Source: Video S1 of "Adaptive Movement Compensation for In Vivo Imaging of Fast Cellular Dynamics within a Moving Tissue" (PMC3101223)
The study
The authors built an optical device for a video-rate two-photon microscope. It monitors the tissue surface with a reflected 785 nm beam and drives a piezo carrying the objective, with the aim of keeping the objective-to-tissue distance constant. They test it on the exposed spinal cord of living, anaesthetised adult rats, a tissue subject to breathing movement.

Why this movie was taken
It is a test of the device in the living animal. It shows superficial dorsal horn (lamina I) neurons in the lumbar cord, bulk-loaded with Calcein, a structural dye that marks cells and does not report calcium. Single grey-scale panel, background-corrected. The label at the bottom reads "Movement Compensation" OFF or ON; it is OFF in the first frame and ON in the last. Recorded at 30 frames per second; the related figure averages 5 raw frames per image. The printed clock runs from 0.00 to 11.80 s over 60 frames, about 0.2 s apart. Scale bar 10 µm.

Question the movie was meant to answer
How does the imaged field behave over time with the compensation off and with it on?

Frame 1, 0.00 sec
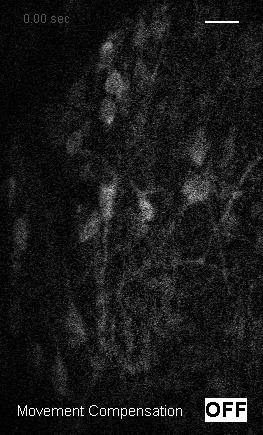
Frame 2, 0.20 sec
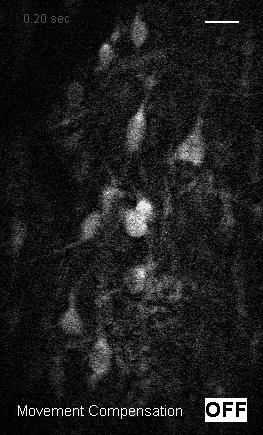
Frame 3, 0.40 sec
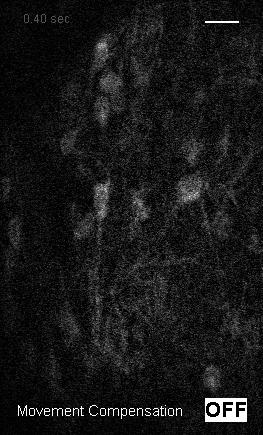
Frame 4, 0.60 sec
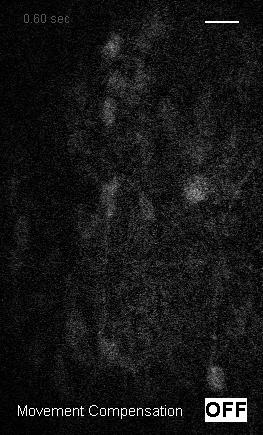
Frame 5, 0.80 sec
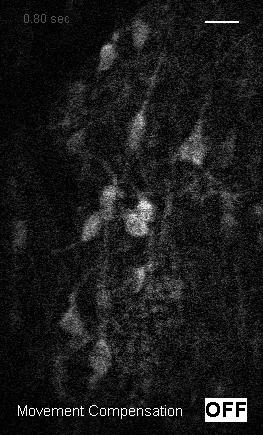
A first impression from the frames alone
The cord takes different sideways paths out and back in each breath, and this loop nearly vanishes under a depth-only correction. Seen: with compensation off, the rounded soma sits about 1.8 µm to one side on passes toward the far level (0.40, 1.20, 2.00 s) and back on return passes (0.60, 2.40 s). The whole field moves together. From 6.00 s the sway is only about 0.3 µm at the same 0.9 s rhythm. Inference: a servo acting only along the optical axis should not remove a sideways loop. One explanation is image alignment before display. A physical alternative is that, with a fixed objective, each breath changes the gap and squeezes the immersion fluid or gel, dragging the cord sideways. Holding the gap constant would remove that force, so the objective would be part of the mechanics. A third is that the breaths were smaller in the second half.

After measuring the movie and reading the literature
Breathing moves the cord in a sideways loop
In one rat, with the focus lock off, spinal cord cells pass the same depth about 1.7 micrometres further to one side on one half of each breath than on the other, and this sway is about sevenfold smaller after the lock is switched on, possibly because the authors' software also aligns the images sideways.

What cannot be tested comes first: the movie has one OFF-to-ON switch in one animal, no raw frames, and no run without the objective. The motion is measured; its cause and the reason it shrinks are inferred.

The exposed cord does not simply rise and fall with breathing here. With compensation off, cells return to the same depth twice in each breath, and on the two passes they lie about 1.7 µm apart sideways. My first estimate selected pairs partly by their shift, which is circular, so I repeated it with the limbs set from depth alone. In 29 of 29 opposite-limb pairs the shift has the same direction and exceeds 1 µm (median 1.69 µm), against 0.15 µm within a limb, and the pattern holds in 6 of 6 breaths. Seven of seven blocks move together, and a soma centroid agrees. The first three frames do not fit the later rhythm, through a short breath or a cut.

With compensation on, the sway is 0.13 µm in amplitude, about sevenfold less. A full-size sway added to these frames was recovered in full, so it would not have been missed.

The puzzle was why a servo along the optical axis should remove sideways motion. The paper shows the premise is incomplete. Z compensation was combined with real-time XY cross-correlation during the experiments, in the acquisition software, and the Figure S1 legend names both Z and X components of the animal's motion. Translation can remove near-rigid sway once the plane is constant. I give this 60%. Against it, the paper does not say that this video was registered; 7 of 30 ON frames exceed the half pixel that whole-pixel rounding would leave; and the ON residue is about 157 degrees from the extrapolated OFF phase. OFF and ON also differ in noise beyond brightness, which gain or averaging could explain.

Smaller breaths in the second half remain possible. Fluid drag by the fixed objective is not excluded but has no evidence of its own (7%). If the OFF frames also passed through the XY routine, the loop's shape may not be the cord's true path.

Breathing-driven x-y motion of rodent cord, removed by translation, is known; differing inhalation and exhalation paths are known in liver and modelled in heart. What is left is the size of the loop in one rat cord field, unplotted in the source: a modest new case of a known kind.

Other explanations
1. Immersion-fluid coupling to a fixed objective: about 7%. For: would fit a loss at the switch. Against: water objective over an ACSF-filled pool, no cover glass described; not needed given the XY correction. Untested: no run without the objective.
2. Smaller breaths or changed mechanics in the second half: about 12%. For: only one switch, and breath depth cannot be read from locked frames. Against: rhythm hardly changes (0.906 to 0.92 s) and the sway is small from the first ON frames. Fig. 2E excursions of about 32 µm are not tied to this clip.
3. OFF and ON processed or recorded differently in other ways: about 12%, overlapping (b). Pixel variance-to-mean ratio is about 12.5 OFF and 6.9 ON, while shared structure is only about 1.3 times brighter in OFF. Gain, averaging or scaling could do this.
4. Oblique cells at different depths imitating sway: under 5% for x (matched-depth pairs, limbs set without x); it may explain part of the depth-linked y drift.
5. Optical side-shift from the moving piezo cancelling the sway: about 4%; no evidence, untested.

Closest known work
Nearest, PMC3543396 (opened in passages): rodent (mouse) cord two-photon movies with x-y and z motion; translation registration was useful for x-y motion caused by breathing in brain and spinal cord. Same motion and remedy. What is left as new: in one rat cord field, the size of the path difference between the two halves of a breath.
PMC3101223 (source, opened in full): Z and X cyclical motion and XY correction; no loop measured.
PMC11005968 (opened in passages): defines hysteresis as different paths in inhalation and exhalation, human liver 4DCT, up to 5.0 mm. Same kind of loop, other organ and scale.
PMC3304801 (opened in passages): ellipse model for respiratory hysteresis of the heart in MRI; other organ.
PMC7187339 (opened in passages): review of motion artefacts; cites the source.
PMC10245895 (opened in passages): large rostrocaudal shifts in awake mouse cord, fixed in software; not a breathing loop.
PMC4123881 and PMC3468146 (opened in passages): restrain or gate cord motion; no loop in the passages.
PMC2988506 (tried, not in the open collection).

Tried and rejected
Limbs chosen by sideways shift: circular, replaced by a check. Fixed sensor pattern as a sign of registered frames: none found even in OFF, so not testable. Non-rigid residue in ON: at most about 0.05 µm per block, but OFF blocks differ by under 0.2 µm, so it does not discriminate. Noise autocorrelation as a sign of interpolation: slightly higher in ON, confounded by zero-clipping and brightness. Half-pixel bound as a sign of whole-pixel registration: exceeded in 7 of 30 frames, so no longer counted in favour. Edge in frame 41 (a band 21-27% dimmer above row 60): could be one faulty raw frame in an average, not conclusive. Nine searches found no report of the loop in rodent cord; weak evidence of absence.

